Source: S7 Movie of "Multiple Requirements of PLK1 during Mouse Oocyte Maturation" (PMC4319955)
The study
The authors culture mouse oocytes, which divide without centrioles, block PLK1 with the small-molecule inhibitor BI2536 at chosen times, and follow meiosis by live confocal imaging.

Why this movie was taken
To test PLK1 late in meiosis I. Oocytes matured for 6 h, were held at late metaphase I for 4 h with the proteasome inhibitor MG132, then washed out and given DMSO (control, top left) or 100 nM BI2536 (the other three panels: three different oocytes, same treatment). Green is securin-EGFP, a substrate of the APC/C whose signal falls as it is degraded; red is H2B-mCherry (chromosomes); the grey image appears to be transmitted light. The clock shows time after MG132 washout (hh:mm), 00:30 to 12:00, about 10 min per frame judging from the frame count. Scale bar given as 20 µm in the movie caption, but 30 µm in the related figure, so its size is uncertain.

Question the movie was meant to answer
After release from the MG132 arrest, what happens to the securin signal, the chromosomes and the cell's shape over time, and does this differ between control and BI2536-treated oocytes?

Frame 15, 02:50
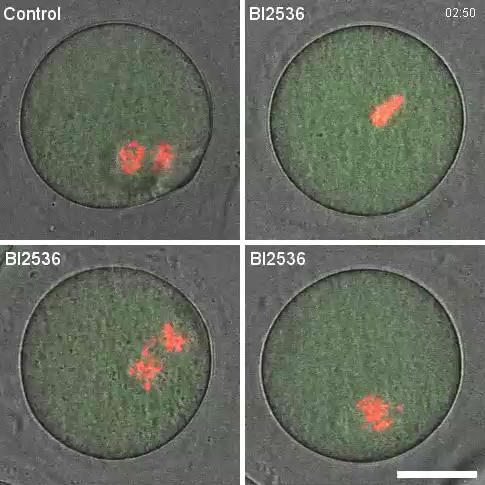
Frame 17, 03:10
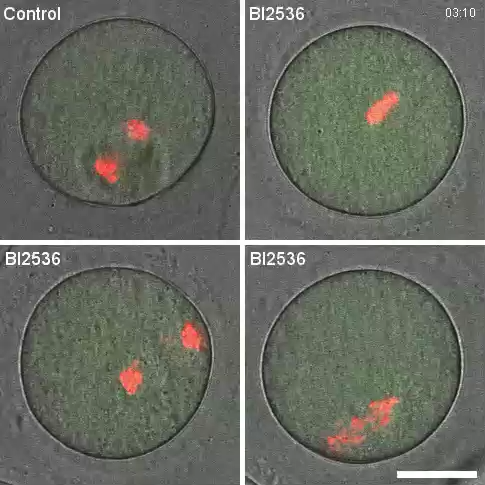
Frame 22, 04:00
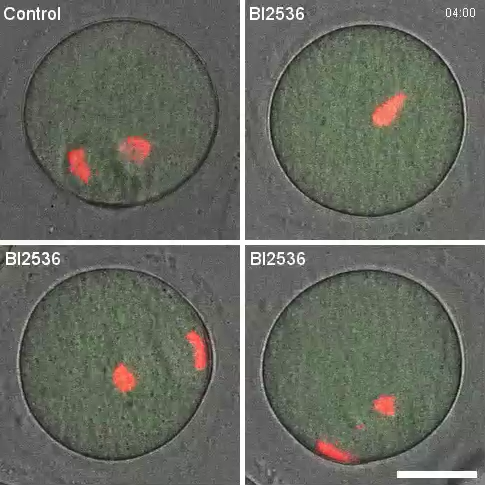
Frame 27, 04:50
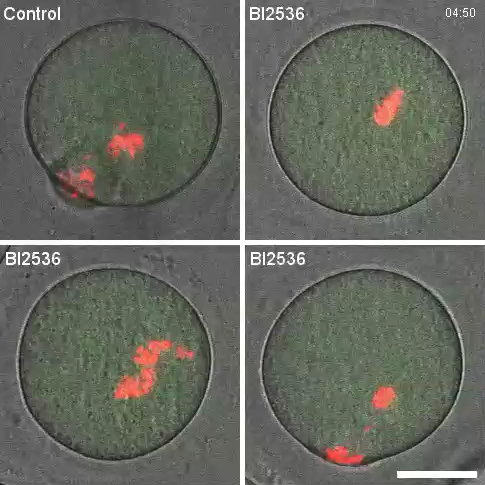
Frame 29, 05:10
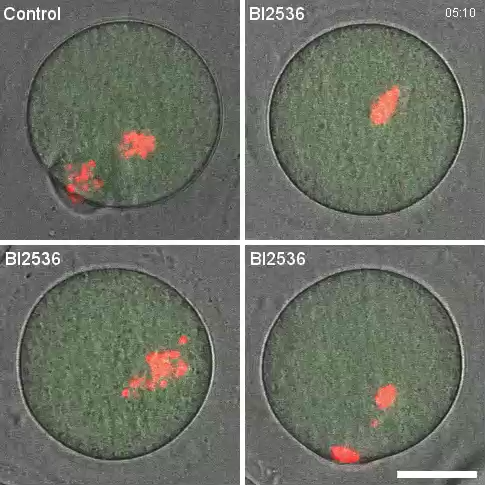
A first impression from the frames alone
Homologues stay together for over nine hours although securin falls to the level at which the other oocytes divide. Seen: securin-EGFP falls to about 30-40% of its start by 03:10-04:50 and about a quarter by 12:00, yet the plate never splits. It changes from a bar to a tapered form, then a thick block, and ends notched and lobed. Established: cyclin B1-CDK1 can restrain separase independently of securin, and cohesin cleavage depends on REC8 phosphorylation. Inference: partial APC/C activity may clear securin without clearing enough cyclin B1, or cohesin may be poorly cleavable. The late lobing could be slow loss of plate integrity (cohesion fatigue).

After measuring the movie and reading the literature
Securin destroyed, yet the chromosomes never separate
One of the three PLK1-inhibited mouse egg cells in this movie destroys the anaphase brake securin, a little slowly but to the usual low level, yet its chromosomes stay in one plate to the end of the movie; the authors already show, count and discuss this in the source paper.

What is untested comes first: nothing in this movie shows whether cohesin was cut, whether separase was active, or how much CDK1 activity remained. What is seen is one PLK1-inhibited oocyte of three that loses securin and never separates its chromosomes; the other two treated cells and the single control do separate.

The pixels confirm that. In the upper-right oocyte securin-EGFP falls somewhat more slowly than in its neighbours, crossing half at 3.0 h rather than 2.2-2.5 h, and ends at about 0.27 of its start. The others divide near 0.3-0.4, a level this cell reaches some 40-60 minutes later. Its chromosomes are one connected mass in 70 of 70 frames at four thresholds, while the same masks break apart from frames 14-18 in all three neighbours. The plate thickens modestly. The late notch is visible and solidity drops slightly at every threshold, but the values overlap the control's plate, so cohesion fatigue is not supported beyond a hint.

The full combination is absent from both other movies I opened. With BI2536 at metaphase I and no MG132 hold, the plate also stays whole, but securin falls only to about 0.56. With BI2536 plus reversine it falls slowly to about half. Both fit weak APC/C activity, and they count against a purely downstream block.

The finding is the paper's own. The movie legend labels this cell as showing no segregation. Figure 7 shows it, counts its class at 63% of treated oocytes, plots securin converging on control, and reports a slower rate. Supplementary figure 7 finds similar cyclin B-EGFP loss in dividing and non-dividing cells. The Discussion states the paradox and proposes that PLK1 phosphorylates REC8 to make it cleavable.

Of the reader's two explanations, uncleared cyclin B is weakened but not excluded by supplementary figure 7: that tagged reporter falls only to about 0.6-0.7 even in controls, and cyclin B1-CDK1 alone can hold separase in these cells (PMC12017502). Poorly cleavable cohesin is the authors' idea; later work reviewed in PMC9656630 shows that Rec8 must be phosphorylated, by Aurora B/C, and leaves other kinases open. I put a block downstream of bulk securin and cyclin B loss at about 55%, for the non-dividing class only, since 37% of treated oocytes in the paper do separate. A separase sensor, REC8 staining and spreads would decide. This is a correct rediscovery of a reported result, and only the late plate shape of one oocyte goes beyond it.

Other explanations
1. Slow or partial APC/C activity leaves enough active cyclin B1-CDK1 to restrain separase (about 30%). For: slower securin decay here, in Fig 7E, Fig 6E and Fig 5E; in mouse oocytes securin or cyclin B1-CDK1 alone can suppress separase (PMC12017502). Against: cyclin B-EGFP loss in non-dividing cells resembles control (S7 Fig C), though this exogenous reporter falls only to about 0.6-0.7 in all groups, mean rates are somewhat lower with BI2536 (S7 Fig D), and CDK1 activity was not read.
2. Spindle or kinetochore force failure with cohesin actually cut (about 10%). Against: one compact plate in 70 of 70 frames. Not excluded without spreads.
3. Measurement artefact: autofluorescence floor, bleaching, or a split hidden along the line of sight (under 5%). Against: the three neighbours reach a similar floor and visibly split; control and lower-left green partly recovers; single piece at four thresholds.
4. Late lobing as cohesion fatigue (about 10% for that detail). For: small late solidity drop at all four thresholds. Against: overlaps the control plate, and the plate turns during the movie, so projection can make a notch.

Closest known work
PMC4319955 (source, opened): same oocyte, same observation, same REC8 idea. Left as new: only the late plate shape of one oocyte, which is weak.
PMC9656630 (review, passages opened): mammalian Rec8 needs phosphorylation for separase cleavage, by Aurora B/C at S482; different kinase, leaves other kinases open.
PMC12017502 (passages opened): securin or cyclin B1-CDK1 alone suffices to suppress separase in mouse meiosis I; no PLK1 inhibition in the passages read.
PMC5575893 (passages opened): the PLK1 inhibitor GSK461364 disrupts homologue segregation in pig oocytes, with more arrest at anaphase-telophase I; securin was not followed in the passages read.
PMC2994640 (abstract opening only): CK1 and Cdc7-Dbf4 control of Rec8 cleavage in meiosis.

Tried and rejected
First plate mask (red minus green) exaggerated growth because green under the plate falls; replaced by red minus blue. Control solidity from a check (0.876) mixed egg plate and polar body; replaced by the egg-side mask, which weakened my statement that the lobing is unremarkable. My first S5 green curves put the background patch inside oocytes and were wrong; remeasured around the chromosomes in a check, though jumps remain from image shifts. Automatic piece counts in S6 and S5 included the scale bar or labels, so separation there is by eye. Hidden two-mass anaphase: rejected. Control crops in checks cut the plate and were not used.

